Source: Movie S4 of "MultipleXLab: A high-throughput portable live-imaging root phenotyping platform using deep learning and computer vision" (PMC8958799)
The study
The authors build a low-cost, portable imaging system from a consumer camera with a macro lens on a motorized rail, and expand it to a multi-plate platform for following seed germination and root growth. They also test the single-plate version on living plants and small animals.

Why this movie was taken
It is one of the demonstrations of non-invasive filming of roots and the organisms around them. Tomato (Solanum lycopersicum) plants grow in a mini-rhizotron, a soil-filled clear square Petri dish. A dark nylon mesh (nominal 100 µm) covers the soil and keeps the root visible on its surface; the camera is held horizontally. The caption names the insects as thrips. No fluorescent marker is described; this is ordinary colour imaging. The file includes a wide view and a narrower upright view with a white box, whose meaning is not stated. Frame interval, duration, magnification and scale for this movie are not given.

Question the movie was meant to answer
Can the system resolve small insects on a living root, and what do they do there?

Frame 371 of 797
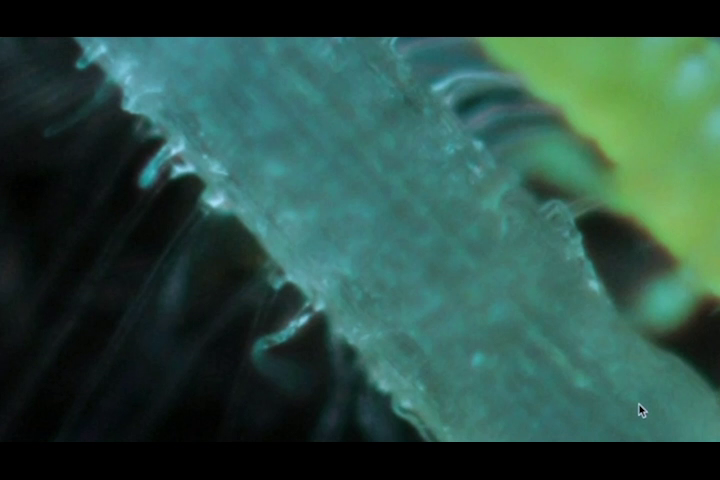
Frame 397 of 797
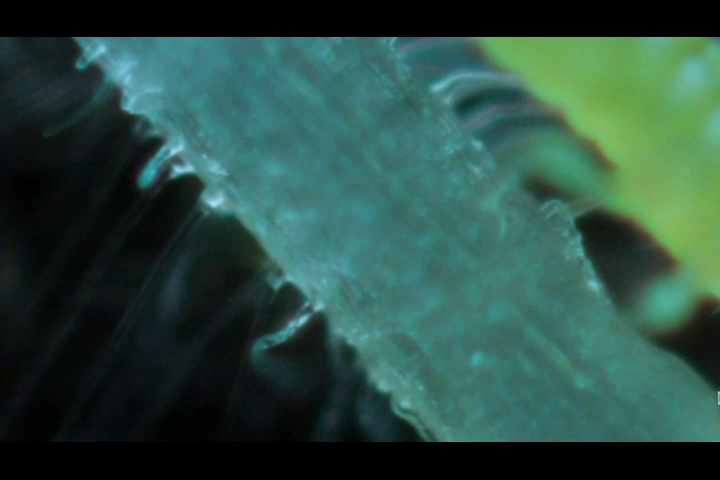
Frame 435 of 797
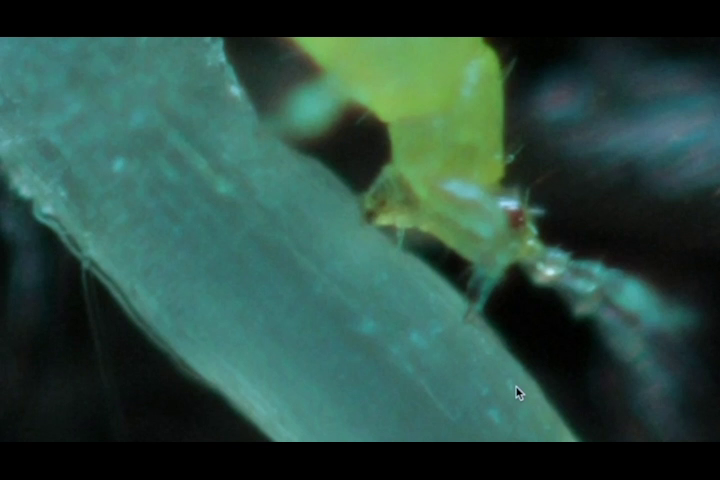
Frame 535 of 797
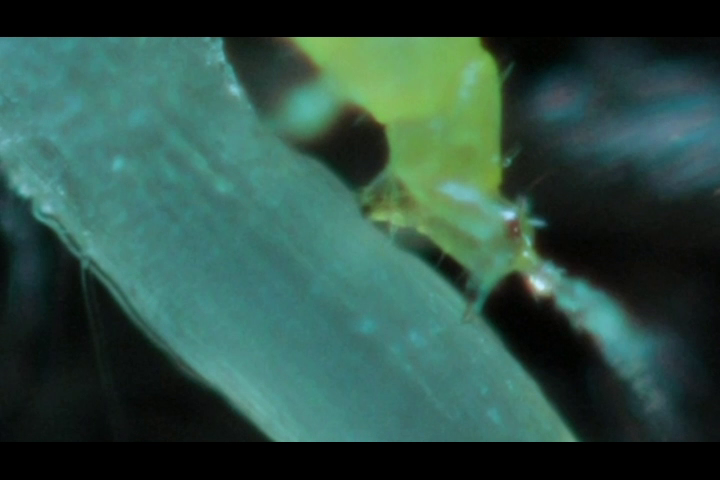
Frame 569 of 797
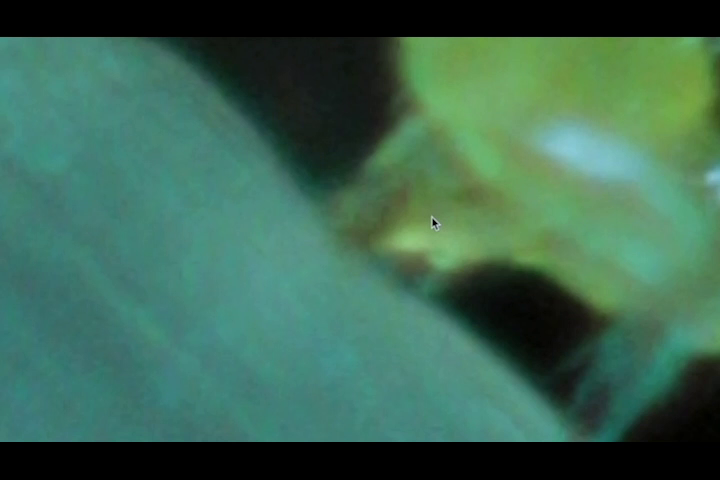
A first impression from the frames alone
Head nods grow deeper, then end in a sustained lowered posture: a possible complete thrips probing sequence on a living root. Frames show the eye and antennal bases dipping and recovering several times over a nearly fixed cone and foreleg. One clear dip is near 465 and the deepest is near 531, where the gap under the head narrows and the cone looks shorter. The head then stays partly lowered through 553. In leaf-feeding thrips, nodding is known to drive the mandible, and a quieter phase can be sap uptake. That ordered sequence on a tomato root is the strongest feeding evidence here, and unexpected for an insect group known mainly from shoots. Penetration and ingestion are inferred.

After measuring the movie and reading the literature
Thrips larva nods on root without deepening strokes
In one film of one young thrips on a tomato root, the head dips at least four times over a nearly fixed mouth cone and foot, but the dips do not grow in size, and during the lowest one the mouth cone lifts and shifts slightly, so a single ordered probe ending in sap uptake is not shown.

A thrips larva stands beside a tomato root near its tip, mouth cone against smooth epidermis and a foreleg on the surface. The first reader saw nods growing deeper and ending in a held lowered posture, and proposed a complete probing sequence. What that needs was tested and mostly came out against it; penetration and ingestion could not be tested at all.

The nods are real. In one larva I count four dips (415, 441, 461 and 527-533), plus the start of a fifth at 557. Root and foot stay steady to about 1-2 px while the eye moves roughly 7-15 px toward the root, and the dark gap under the head narrows each time.

The claimed order is not there. Strokes measure about 10-14, 7-9, 15 and 11-12 px, so they do not grow. The last dip does reach the lowest absolute position, but only because the resting position creeps toward the root throughout while the thorax settles. The lowered posture began near 493, before the supposed final nod; another dip starts at 557 and the shot is cut at 567. Frame 465 is recovery from 461.

The cone apex stays in place in three of the four dips. In the fourth, 527-531, it lifts 3-5 px and comes to rest about 4-5 px farther back along the root. The shorter-looking cone is therefore not evidence of deeper entry. I first took this, with a similar lift at 475, as stepwise re-siting. A further test weakened that: at 475 the head was raised, the apex returned to its old place and then slid gradually, and at 527-565 other head markers also shifted back 3-5 px, while a chin seta did not lift. One repositioning is seen; whether it is a new mouth site or a change of posture is open.

I favour repeated nodding consistent with probing attempts, with posture adjustment as the main rival. Only about one distinct image per four file frames exists, in unknown time, so rates and phase lengths cannot be given. At the later zoom the eye is out of frame; the head is fairly quiet for a stretch, but shallow nods would be missed.

The source paper already calls this root feeding without analysing it; Figs 1-4 show no such larva or nod. Two other movies gave no usable comparison. Ten searches found no open account of thrips nodding on roots; nodding on leaves is recalled, not opened. What remains new is a small description of one animal.

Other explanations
1. One ordered sequence of nodding, penetration, then sustained uptake (about 10%). For: 531 is the lowest absolute position; head glint fairly still 619-689. Against: strokes not ordered, apex displaced in the lowest dip, lowered posture predates it, new dip at 557, cut at 567. At later zoom the eye is out of frame and shallow nods would be missed.
2. Posture adjustment, tasting or palpation without penetration (about 25%). For: thorax settles, whole head shifts back by 3-5 px, antennae swing, apex slides gradually 479-497. Against: three dips with apex and foot in place.
3. Imaging artefact (about 5%). Against: eye moves 7-15 px while root and foot stay within 1-2 px; template, red-centroid and gap measures broadly agree. Slow late changes may include out-of-plane roll, as the red eye signal fades after about 539.

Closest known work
Nearest opened: PMC8958799, the source: same larva and movie, claims root feeding; what is left as new is only the description of 4 head dips and one cone displacement. PMC10283076 (opened, keyword passages): describes thrips as piercing-sucking sap feeders, citing Hunter & Ullman 1992; artificial diets, no nods or roots. PMC6868284 (opened, keyword passages): western flower thrips on tomato, oviposition and virus inoculation; no nod record found. PMC3324680 (opened, keyword passages): thrips on pyrethrum leaves; no head movement found. PMC3925295 and PMC4765779 (search abstracts only): larvae on bean leaf discs; thrips on Arabidopsis shoots. Nodding during thrips probing on leaves is recalled from older literature that I did not open: a lead, not a test. Ten searches found no open paper on thrips nodding on roots; weak evidence of absence.

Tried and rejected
My first reading of two or three discrete mouth sites: rejected after a check, because the apex returned to its old place after 475 and then slid gradually. Red-centroid eye tracking failed at 461 and is weak after 539. Cone template matches were poor at 475 and 527-531 (r 0.78-0.86), so the dark apex was tracked, with a wider-window false lock at those frames corrected by a narrower window. Head glint at later zoom cannot exclude shallow nods, since it moved only about 1 px in the 461 dip; the cone track there drifts and was not used. S1 gave no scorable leaf comparison.

